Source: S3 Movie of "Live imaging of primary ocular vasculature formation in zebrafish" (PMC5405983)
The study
The authors use time-lapse microscopy of living transgenic zebrafish embryos, together with in situ hybridization and reconstructed serial sections of wild-type embryos, to describe how the first blood vessels of the eye form. Earlier work had shown that most head vessels come from two clusters of vessel precursor cells (angioblasts).

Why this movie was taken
It is the side view of the descriptive time-lapse series, complementing a dorsal view. One living, anaesthetised Tg(flk1:EGFP)k7 embryo, with no experimental treatment of vessel growth, is filmed by multi-photon microscopy. EGFP, shown in white on black, marks endothelial cells; other tissues, including the eye itself, are unlabelled. Pigment was suppressed with PTU or by using an albino mutant; the paper does not say which here. Single panel, projected from z-stacks; rostral is left, dorsal is up, and the left eye region is the main subject. Filming starts at the 15-somite stage and lasts 27 h, one stack every 18 min (90 frames). No clock or scale bar is visible in the frames checked.

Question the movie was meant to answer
Where do the vessels of the eye region arise, and how do they grow and connect over time?

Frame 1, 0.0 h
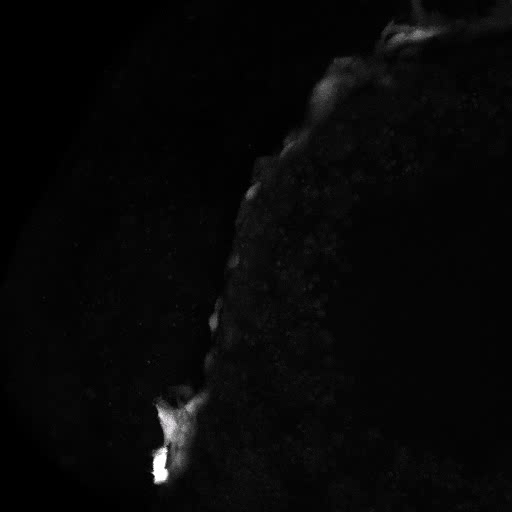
This embryo is about to build the first blood vessels of its eye. The optic cup, lens and brain have no vessels of their own at the start; their supply must come from angioblasts, mesodermal precursors that express the VEGF receptor flk1 and so carry EGFP in this line. Earlier work traced most head vessels to two paired clusters, a rostral and a midbrain one (PMC4406013). Such cells normally migrate, adhere into cords and open lumens, while later sprouts extend and fuse with neighbours so that blood can circulate. The untreated embryo is filmed to learn which cluster supplies each eye vessel, and in what order they join.

At 15 somites no vascular network exists. EGFP-positive cells lie along a narrow, broken strip, probably where the head meets the yolk. A compact, strongly EGFP-positive group sits at the rostroventral end and is probably the rostral cluster, although its saturated spot could be something other than endothelium. Larger, blurrier groups lie at the caudodorsal end; they could be midbrain angioblasts or precursors of a deeper artery. Between them, isolated oval or spindle-shaped cells are spaced along the strip. They may be migrating angioblasts, but flk1-related myeloid precursors are also possible: at this stage these converge between eye and heart before scattering over the yolk (PMC3281886). One frame cannot show direction. The unlabelled territory rostral to the strip, presumably including the eye, contains no clear endothelial cells.

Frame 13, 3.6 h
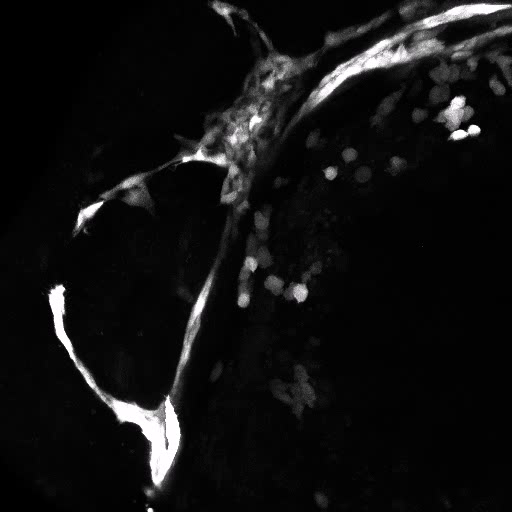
The angioblasts have shifted from scattered precursors to cord formation and invasion around the eye. The rostral cluster moves first: by 0.6 h its leading cell extends a forked tip, and the sprout then lengthens steadily along the presumed rostral eye margin. Its saturated spot stays continuous with this cord, supporting endothelial identity. A second front follows almost at once: a faint arc lies over the dorsal eye margin at 0.9 h and points a fine tip rostrally by 1.2 h. A crowded mesh, probably the midbrain cluster, brightens behind it from 1.5 h and sends another sprout dorsally by 2.4 h. The two eye sprouts therefore grow toward each other nearly from the start, but have not joined. VEGF from neighbouring tissue probably guides them.

The rostral cluster also extends a cord caudally along the strip, perhaps an early carotid or aortic link; it fades toward the midbrain cluster, and no lumen or flow is demonstrated. The blurry caudodorsal group mostly becomes a separate thick cord.

From about 1.5 h, rounded cells leave the strip and spread over the yolk. Primitive myeloid precursors are known to scatter this way (PMC3281886), so macrophages retaining EGFP are likely, although endocardial precursors remain possible.

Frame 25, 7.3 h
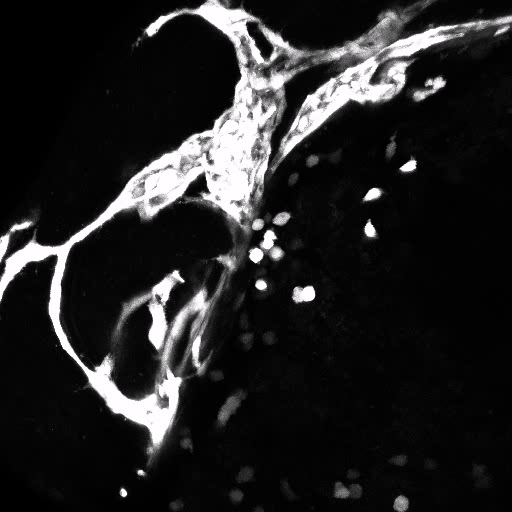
The two clusters now close a vessel ring around the eye. Their sprouts lie almost tip to tip at 4.2 h, are joined by a faint thread at 4.6 h and form one continuous cord by 4.9 h. In other embryos the primordial midbrain channel, from the midbrain cluster, meets the cranial division of the internal carotid, from the rostral one, at 21 to 22 hpf (PMC4406013), so these are probably the dorsal rim and rostral limb. A spur points rostrally from near the junction already at 4.6 h and lengthens afterwards, so tip-cell activity continues through contact. By 6.1 h another EGFP-positive strand, possibly from the opposite side, lies nearby.

The rostral cluster also buds a sprout into the eye region from 3.9 h, with a forked tip by 4.6 h. It later meets a curved strand, and by 7.3 h its base has pinched. This is probably the optic or hyaloid artery, which is known to come from this cluster, though projection hides depth. The ventral link splits into several strands, implying remodelling.

The midbrain mesh thickens, its dorsal branch arches rostrally, and by 7.0 h a thin strand curves from it down the caudal eye margin. Gaps within the cords could be early lumens, but no flow is shown. Yolk cells change shape and some gather beside the midbrain cluster, favouring macrophages.

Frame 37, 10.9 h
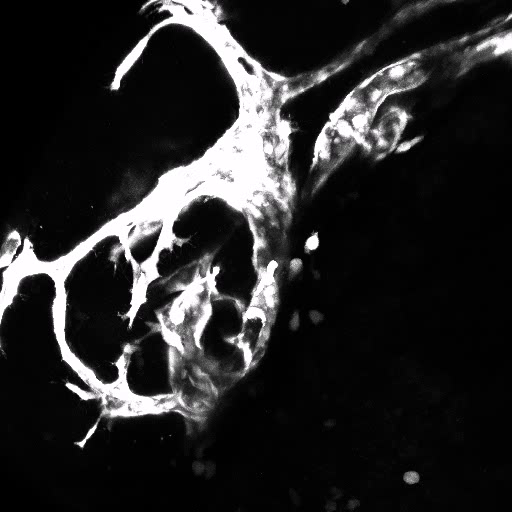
The vasculature now switches from building a ring to growing branches inside it, laying a superficial supply over the eye. The dorsal rim buds a sprout from 8.2 to 8.8 h, which is long and branch-tipped by 9.1 h. A second, thicker sprout starts just caudal to it and, by 10.6 to 10.9 h, converges with it in a V whose spiky tip points ventrally; one or two such sprouts, bridging into one vessel, are typical of other embryos (PMC4406013). A sprout from the ventrorostral corner grows inward toward the central group, while others leave the ring outward, one forked. VEGF from eye and brain probably recruits these tip cells. The dorsal arch also lengthens.

The central group is continuous again with its rostral base, also in selected slices of this recording (S4 Movie). From 9.1 h the midbrain cluster's caudal link thickens and extends ventrally; by 10.9 h its end curves under the eye toward that base. It is probably the future optic vein approaching the artery, since cells from the midbrain channel are known to form the peripheral hyaloid vessels. Flow remains unproven.

Rounded yolk cells crowd along this link, then dwindle by 10.9 h. Macrophages are known to enter the head from the yolk, but reporter loss or washout is also possible.

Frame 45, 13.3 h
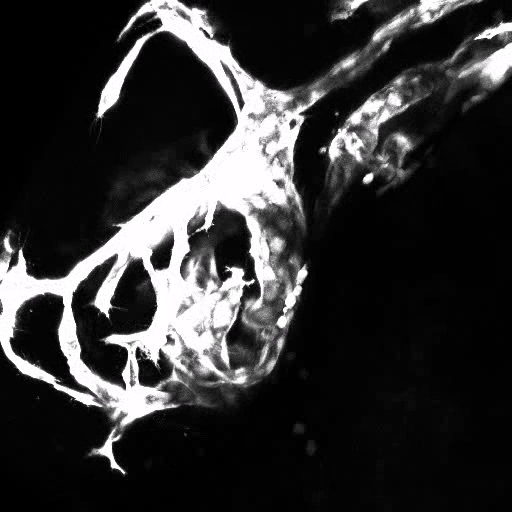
Anastomosis now dominates, as separate sprouts fuse into closed loops. The V's ventral tip and the inward sprout from the ventrorostral corner almost touch at 11.8 h and are continuous from 12.1 h, bridging the eye between dorsal rim and ventral ring. The bridge then thickens, with a spur and ragged processes at the junction, so tip-cell activity outlasts contact. A narrow dark centre in its ventral limb may be an early lumen.

Outside the ring, the descending rostral strand and an outward sprout from the ventrorostral corner join by about 12.4 h, closing a second arch. Meanwhile a third sprout from the dorsal rim advances steadily with a filopodia-bearing tip, and a short one starts caudal to the V by 13.0 h.

The midbrain cluster's caudal link widens strongly and curves beneath the central group to its base, so artery-like and vein-like sources now probably meet inside the eye. The central group becomes denser. It appears to overlap the bridge, but the V is missing from the slices of this recording that hold the group (S4 Movie), so most of the bridge lies in another plane. Rounded EGFP-positive cells line the caudal vessel, possibly macrophages; flow remains unproven.

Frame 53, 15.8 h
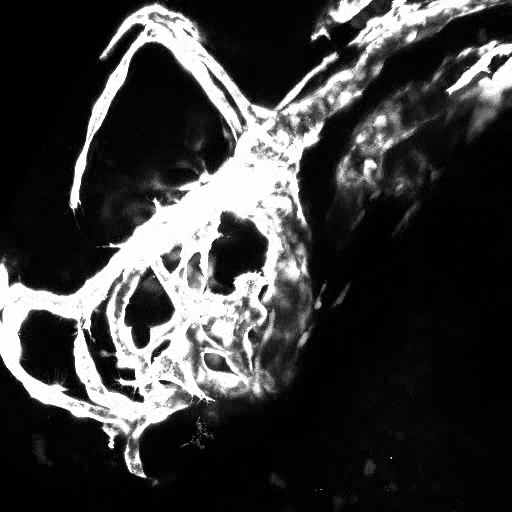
The vessels inside the ring are now fusing, opening lumens and possibly losing redundant links. The third dorsal sprout nears the bridge's rostral spur at 13.7 h, touches it by 14.3 h, and by 14.6 h the two form one cord; they meet in the same selected slices (S4 Movie), so this is not mere overlap. A dark centre, visible during contact, then widens along most of this limb by 15.5 h, supporting lumen formation, though flow remains unproven. The bridge's short ventral limb splits and collapses into a compact mesh. The fourth sprout lengthens over the central group but in a different plane, so they have probably not joined.

The central group changes from a dense clump into loops around dark openings by 15.2 to 15.8 h, probably the start of the hyaloid network behind the lens.

The ring's rostral limb narrows at its dorsal attachment from 14.9 h while the outer arch thickens, possibly early pruning or only cells rearranging.

Outward growth continues. The dorsal arch's filopodia-bearing sprout advances steadily back toward the eye, the rim puts out fine dorsal spikes, and a straight sprout leaves the caudal junction by 15.5 h, perhaps toward hindbrain. The row of rounded cells disperses into elongated ones, consistent with migrating macrophages.

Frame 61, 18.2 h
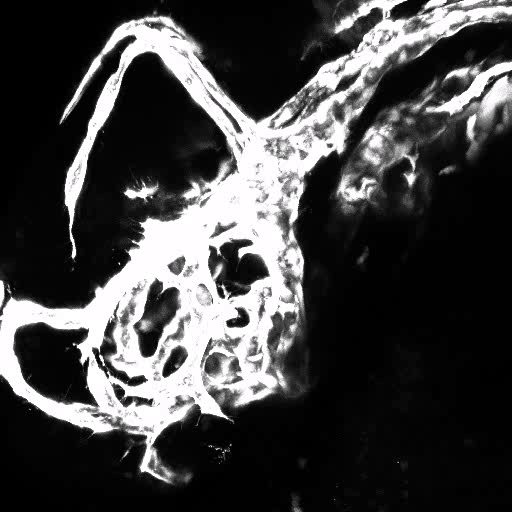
The vessels now make smaller loops and lengthen their outer branches. Deep in the ventral part of the eye, the central group opens into a rounded basket of loops, with two large openings by 18.2 h. It adjoins the caudal vessel, so it is probably the circular hyaloid network forming between optic artery and vein. More superficially, spiky processes enter the large caudal gap inside the ring by 17.0 h, and strands cross its dorsal part from 17.3 h, dividing it by 18.2 h, even as the bridge limbs thicken.

The lumen-like centre of the third limb narrows around 16.7 to 17.3 h, then the limb looks broader and mottled, so its lumen is probably still unstable. From the ventral mesh, filopodia-bearing sprouts stretch toward the ring's rostral limb; contact is unproven.

That limb looked thicker around 17.0 h before narrowing again dorsally, so the earlier narrowing is not yet clear pruning.

The straight caudal sprout merges with a neighbouring strand by about 16.7 h, making a parallel route that thickens. Both descending dorsal branches lengthen, the nearer behind a newly slender tip. A spiky strand appears beyond the dorsal rim by 17.6 h, possibly a brain sprout or a deeper vessel.

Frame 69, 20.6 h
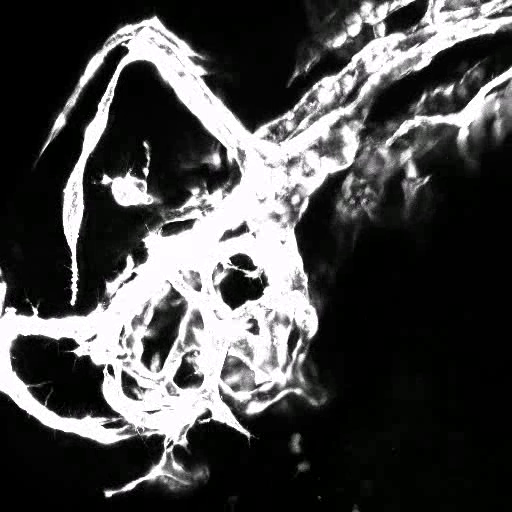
The vessels keep sprouting, but not every fine link lasts. In the caudal gap, the strands seen at 18.2 h are largely gone by 19.1 h and a new thin strand grows in from 20.3 h and crosses by 20.6 h, so the subdivision I described was provisional. Just ventral, the central basket consolidates: its loops become enclosed by a smooth, nearly complete outer rim by 20.6 h, best seen in selected slices of this recording (S4 Movie), which fits a circular hyaloid vessel.

The nearer descending branch forks at its tip at 19.1 to 19.7 h, then becomes slender and beaded while nearing the upper limb of the outer arch; it probably seeks a partner, but has not joined. The ventral outgrowth extends a long process rostrally.

The dorsal rim's spikes lengthen into strands alongside it. The isolated spiky strand becomes a cup, then a compact, filopodia-bearing mass, perhaps a deep sprout seen end-on.

The ring's rostral limb tapers at its dorsal end while ventral-mesh strands crowd against it, compatible with pruning. Rounded cells over the yolk appear and vanish between frames: possibly early circulation, though rapid migration would also fit.

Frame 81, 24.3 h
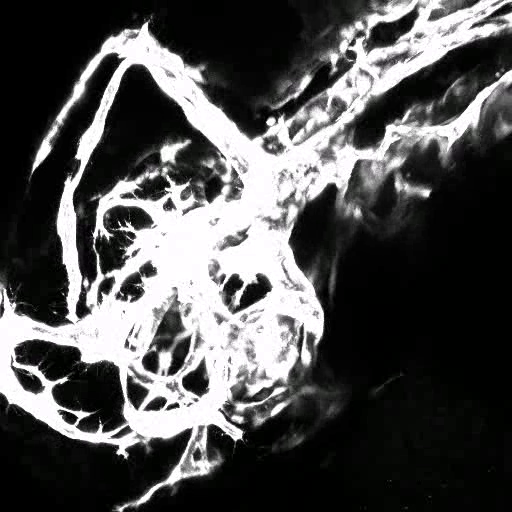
The vessels now pass from searching to connecting. The nearer descending branch's slender tip comes within a narrow gap of the upper limb of the outer arch at 21.5 to 21.8 h and spreads a small foot there. The foot hovers with only faint contact for about two hours, then joins solidly by 24.0 to 24.3 h while the distal branch thickens. This is the partner I suspected, closing another loop, though a continuous lumen is unproven. The farther branch broadens but barely advances.

The isolated mass unfolds into spiky strands from 21.8 h and becomes continuous with a new network on the dorsal rim by 24.3 h, favouring a sprout crossing depth rather than a separate cell cluster. The rim bristles with filopodia from 20.9 h, probably responding to VEGF from growing brain. Inside the outer arch, sprouts from its walls meet and divide the space by 23.7 h.

The central basket now shows a clear circular rim around a filling meshwork, probably the hyaloid vessels behind the lens.

The ring's rostral limb becomes a thin cord, still attached, while the ventral curve becomes a broad vessel, so pruning remains only possible. A caudal strand meets the midbrain cluster's caudal edge by about 21.2 h and brightens, perhaps forming a drainage route, though projection could mimic contact.

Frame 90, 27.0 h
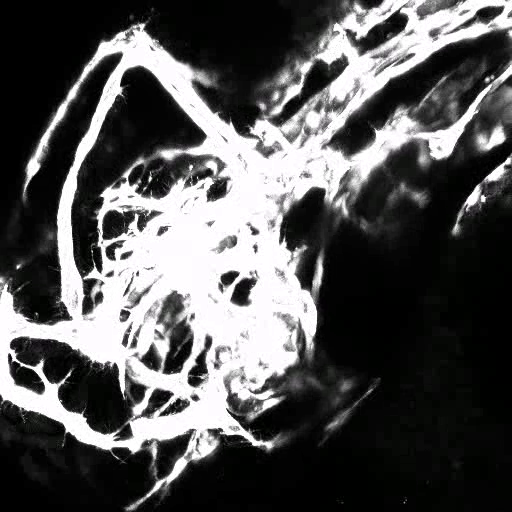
The network now matures by removing a link as it strengthens others. The thin rostral limb of the inner ring is solid until 24.6 h, hangs by a faint thread at 24.9 to 25.2 h, and comes away from the broad ventral curve by 25.5 h, leaving a tapered stub on the dorsal rim. The break came at the ventral end, not the dorsal end I had been watching. Place and age match the dorsal cranial division of the internal carotid, which other embryos prune once a nasal ciliary artery supplies its base; there, reduced flow comes first, one or two of its cells die and most of the rest move to the midbrain channel (PMC3795766). The dorsal stub fits such withdrawal, but this movie shows neither flow nor death.

The newly joined descending branch becomes evenly thick down to its foot, so that anastomosis has stabilised. Patchy strands dorsal to the rim consolidate into a curved vessel meeting the dorsal arch by about 26.1 to 26.7 h, probably supplying brain. Inside the outer arch, however, several cross-strands regress, so that subdivision was partly transient. The central hyaloid basket fills with a dense meshwork inside its rim.

Growth continues: the farther descending branch extends a fine tip, and the ventral curve sends a process caudally. Circulation remains unproven.

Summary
Angioblasts build this network by migrating and forming cords, then by sprouting, fusing and selectively removing links. At 0.0 h, EGFP-positive groups lie at the two ends of a broken strip, with no clear endothelial cells in the presumed eye territory. The probable rostral cluster sends out a sprout by 0.6 h, and a second front, soon backed by the probable midbrain cluster, answers at 0.9 to 1.5 h. The two sprouts become continuous by 4.9 h, closing the ring around the eye dorsally.

From 8.2 to 9.1 h the rim launches sprouts inward. The first bridge to the ventral ring forms by about 12.1 h and a second joins by 14.3 to 14.6 h, while an outer arch closes by 12.4 h. Inside the eye, a sprout from the rostral cluster and a vessel growing down from the midbrain cluster converge, and from about 15 h the central group opens into a looped basket that gains a circular rim by 20.6 h. Later, a dorsal branch joins the outer arch solidly by about 24.0 to 24.3 h, and strands above the rim consolidate by 26.7 h. The ring's rostral limb detaches at 25.5 h. Local VEGF probably guides the sprouts; neither VEGF nor blood flow was imaged.

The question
The movie answers much of it. The first ring grows from two fronts: the 0.6 to 3.6 h frames show the approaching sprouts, and the 4.2 to 4.9 h frames show the join, as known for the cranial division of the internal carotid and the primordial midbrain channel (PMC4406013). Superficial vessels arise as sprouts from existing ring vessels and connect tip to tip (8.2 to 14.6 h), with a later dorsal connection (21.8 to 24.3 h).

The central, probably hyaloid, vessels start as a sprout from the rostral cluster at 3.9 h. The midbrain cluster's caudal link curves under them at 10.9 to 13.3 h, best seen in selected slices of the same recording (S4 Movie). This fits the mixed arterial and venous origin found by photoconversion (PMC4406013), but EGFP alone cannot show which cells came from where. Vessel names rest on earlier work and unlabelled anatomy. Individual lineages, continuous lumens and the start of circulation are unproven.

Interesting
1. The ring's rostral limb breaks ventrally at 25.5 h and leaves a dorsal stub. It probably is the dorsal cranial division of the internal carotid. Others found that it is pruned after the nasal ciliary artery connects, that ablating that artery keeps it, and that about half of embryos without heartbeat fail to prune it (PMC3795766). I am confident in the detachment, not in its cause here. Red-cell imaging with a nuclear endothelial marker in this same view could tell whether flow falls before the limb thins, and whether its cells withdraw or die.

2. Rounded EGFP-positive cells leave the strip from about 1.5 h, move over the yolk and gather near the midbrain cluster. They could be primitive macrophages retaining EGFP from a shared flk1-positive precursor, since myeloid precursors scatter over the yolk at this age (PMC3281886), or endocardial precursors. Confidence is moderate. Photoconversion and macrophage reporters or spi1b loss would test this.

3. Junctions keep sprouting through and after fusion: a spur is present as the first join forms at 4.6 h and then lengthens, and the bridge keeps ragged processes after 12.1 h. Contact may not fully switch off tip-cell behaviour. I am fairly sure of the sprouting, less of which cells do it. Single-cell labelling with Notch reporters and inhibition would help.

